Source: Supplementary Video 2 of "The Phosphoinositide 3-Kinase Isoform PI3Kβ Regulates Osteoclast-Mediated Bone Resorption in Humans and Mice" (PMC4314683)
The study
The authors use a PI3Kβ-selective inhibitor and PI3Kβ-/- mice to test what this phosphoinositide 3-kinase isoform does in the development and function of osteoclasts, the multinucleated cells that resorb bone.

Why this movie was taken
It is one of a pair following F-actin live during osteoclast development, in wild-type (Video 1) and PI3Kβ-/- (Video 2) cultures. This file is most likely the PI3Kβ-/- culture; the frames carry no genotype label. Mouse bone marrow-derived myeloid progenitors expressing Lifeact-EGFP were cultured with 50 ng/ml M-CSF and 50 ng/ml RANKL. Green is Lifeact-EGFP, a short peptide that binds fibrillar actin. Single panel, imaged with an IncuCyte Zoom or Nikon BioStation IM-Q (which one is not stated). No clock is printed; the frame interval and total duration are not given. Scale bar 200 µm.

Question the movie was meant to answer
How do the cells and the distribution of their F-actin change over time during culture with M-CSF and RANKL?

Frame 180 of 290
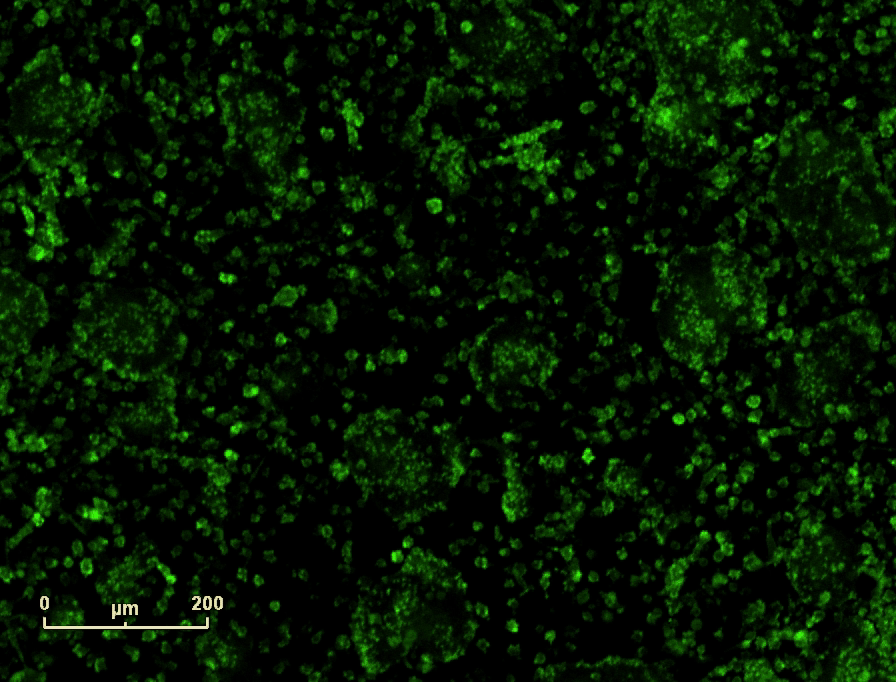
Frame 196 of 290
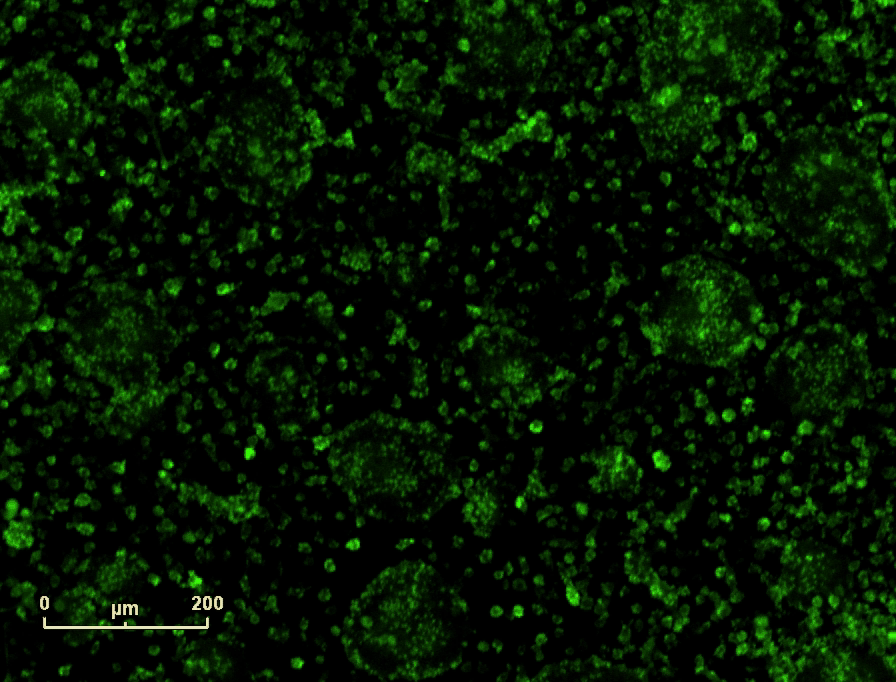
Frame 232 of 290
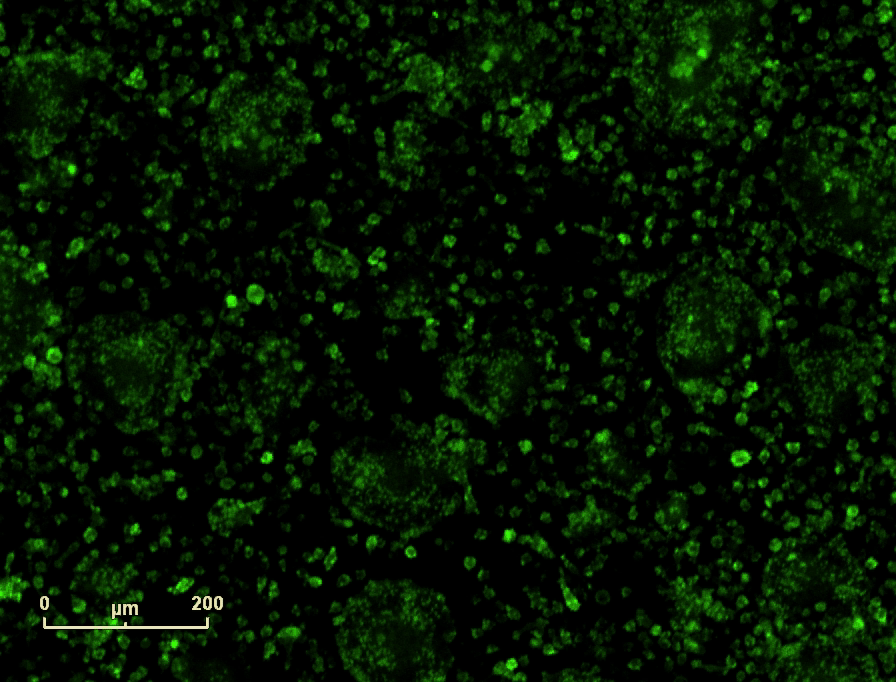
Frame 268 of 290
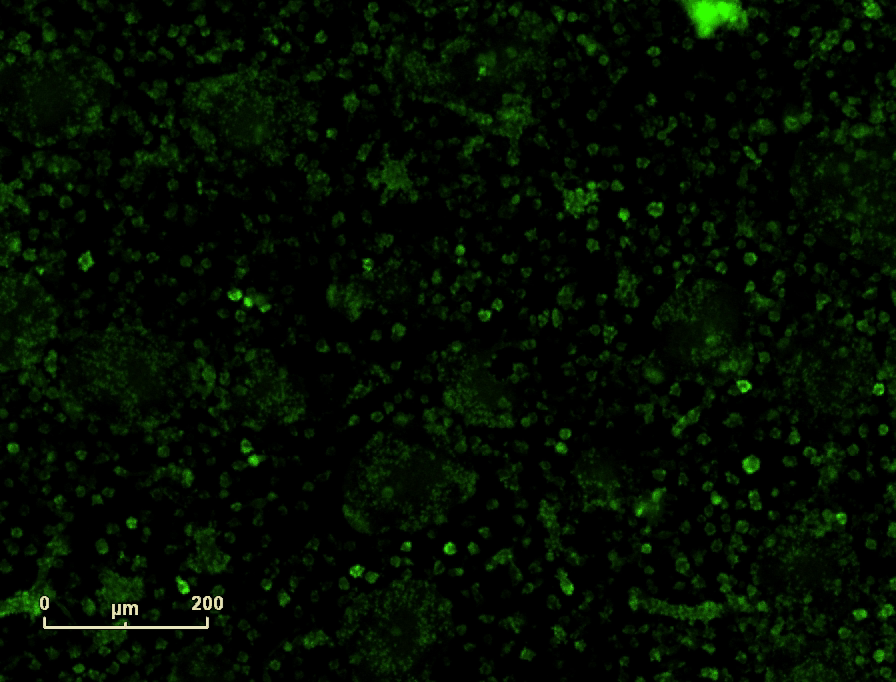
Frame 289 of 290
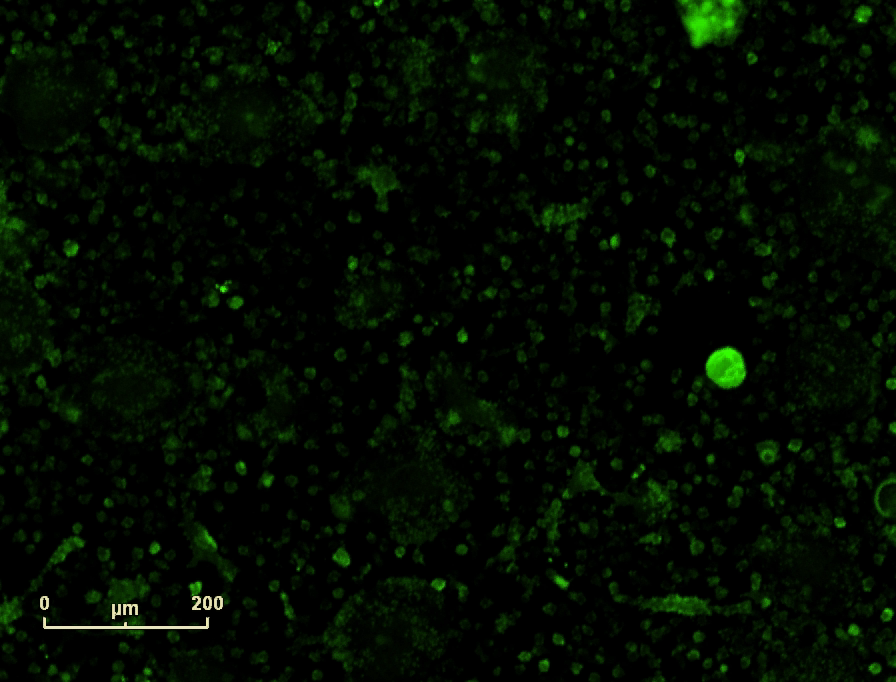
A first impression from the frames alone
Smooth actin rings arise in small cells, without a visible stage of sorted foci. Seen: an upper-right cell repeatedly opens and closes a smooth rim about 20-25 µm wide, slightly angular at frame 280. A cell at the right edge shows an arc that enlarges from about 37 to 50 µm high by frame 289, with little actin inside. The giants, full of foci, form no such rim. The rings seen clearly here come after the first giant collapses, while the field is thinner and dimmer. Inference: belt formation may be a separate all-or-none state chosen by some cells, with a threshold set by cell size, density or age, not the end of gradual sorting in the giants. A cortical rim in a rounded cell, or a detached vesicle-like body, would look similar.

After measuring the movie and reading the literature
Probable mutant osteoclasts start actin rings, then lose them
In the movie that is probably the PI3Kβ-deficient culture, small closed actin rings appear from early on, and 8 of the 10 episodes found fell back to an actin blob or scattered dots within 11 frames; four rings traced from their start in the matching normal culture lasted longer, but short-lived normal rings were not counted by eye.

What could not be tested comes first. The file's genotype is inferred, there is one field per genotype, frame intervals are unknown, density differs by eye, and no podosome or nuclear label exists. Wild-type rings were not followed one by one to learn how many are lost. Any role for PI3Kβ is therefore a suggestion.

Osteoclasts carry podosomes, dots of actin, which in mature cells form a belt at the edge. The first reader saw late rings in small cells and proposed a separate state without a stage of foci.

The rings are real. The upper-right cell forms one at 265-266, 270-271 and 276-286, up to about 22 µm between crests, and loses it each time. But this cell is a patch of granular foci between rings, so foci do precede rings. Nor do rings wait for giants to collapse: others occur at 72, 74-77, 112-113, 122 and 244. In all, 8 of 10 episodes, in four or five cells, ended in a blob or foci within 11 frames; the edge arc and a ring first seen at 289 had not ended.

In wild type, 4 of 4 onsets traced were equally sudden (frames 42, 55, 85, 170), two of them in cells full of distinct foci. All four lasted at least 11 more frames, but they were picked because they were visible later. One detector gave 12 of 88 wild-type tracks of 12 or more frames and none of nine in the probable mutant. Against a clean contrast, the wild-type median is 2.5 frames, only 4 of 12 long tracks doubled in area, and the detector fragments tracks and was tuned on known mutant rings.

The reader's idea of a switch gains some support in wild type. None of six speckled cells followed sorted its foci gradually: two made their own small ring, and four were overrun by a belt rim from a neighbour or the field edge. Fusion is inferred, and finer foci remain inside after the rim passes.

The likeliest account is ordinary podosome-type rings that start but mostly fail to expand here. The paper reports rare mutant rings, about 15%, and rings dissolving under a PI3Kβ inhibitor, but not repeated short-lived rings in the passages read. Cluster-to-ring-to-belt order, and belt cells growing by fusing with podosome-scattered immature cells, are already published. What remains new is small: ring start without ring hold in one probable mutant field.

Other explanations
1. Cell density or culture age, not genotype, limits the rings (about 30%). The field looks more crowded than wild type; not separable with one field each.
2. No real difference in ring loss: wild-type small rings may be lost as often, with the survivors drawing the eye (about 20%). For: short median track in wild type. Against: the very large belts of wild type are absent here throughout.
3. Cortical rim of a rounding or dying cell (about 15% for the upper-right ring, about 40% for the edge arc). For: rim near the cell edge, falling signal late. Against: the upper-right cell cycles between ring and spread patch; a filled bright disc looks different.
4. Phagocytic or macropinocytic cup (about 10%). Against: matching wild-type rings grow to enclose cells.
5. Focus change as whole cause (under 5%): frames 267 and 272 look blurred, but nearby foci stay resolved in most frames.
6. Threshold set by loss of giants or thinning (under 10%): rings at 72-122.

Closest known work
PMC8182410 (passages opened), nearest: live mouse osteoclasts; immature cells have scattered podosomes, mature ones a peripheral belt, and mature cells grow by fusing with mononucleated or immature multinucleated cells. Same: speckled cells coexisting with and feeding belt cells. Differs: SNX10; no ring onset or ring loss in those passages.
PMC5979552 (review, passages opened): podosome cluster, then ring, then belt, with fusion and fission of actin assemblies. Same: order of states and dynamism. Differs: no PI3Kβ loss.
PMC7554939 (review, passages opened): heterogeneity of fusion partners.
PMC3332428, PMC3457939, PMC3900720 (openings only): PI3-kinase products and Tks5 in circumferential podosomes; cofilin; myosin IXB.
LEFT AS NEW: only the repeated short-lived rings in the probable PI3Kβ-/- field, and the detail of sudden onset and rim takeover; the primary live-imaging study behind the review was not found, so the latter may be published.

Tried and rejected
The first strict hole detector missed the known mutant rings at 266-280; its limits were then relaxed with those rings in view, so it is not blind. It still misses 270-271 and includes false hits. A sector-template detector gave many false hits and was dropped. The disc at 202-250 was rejected as a ring. Tracing the edge arc back failed: it enters from outside, and its limits are ambiguous after 285. The claim in my first draft of 'at least five cells' was cut to four or five, and 'nearly all' to 8 of 10.

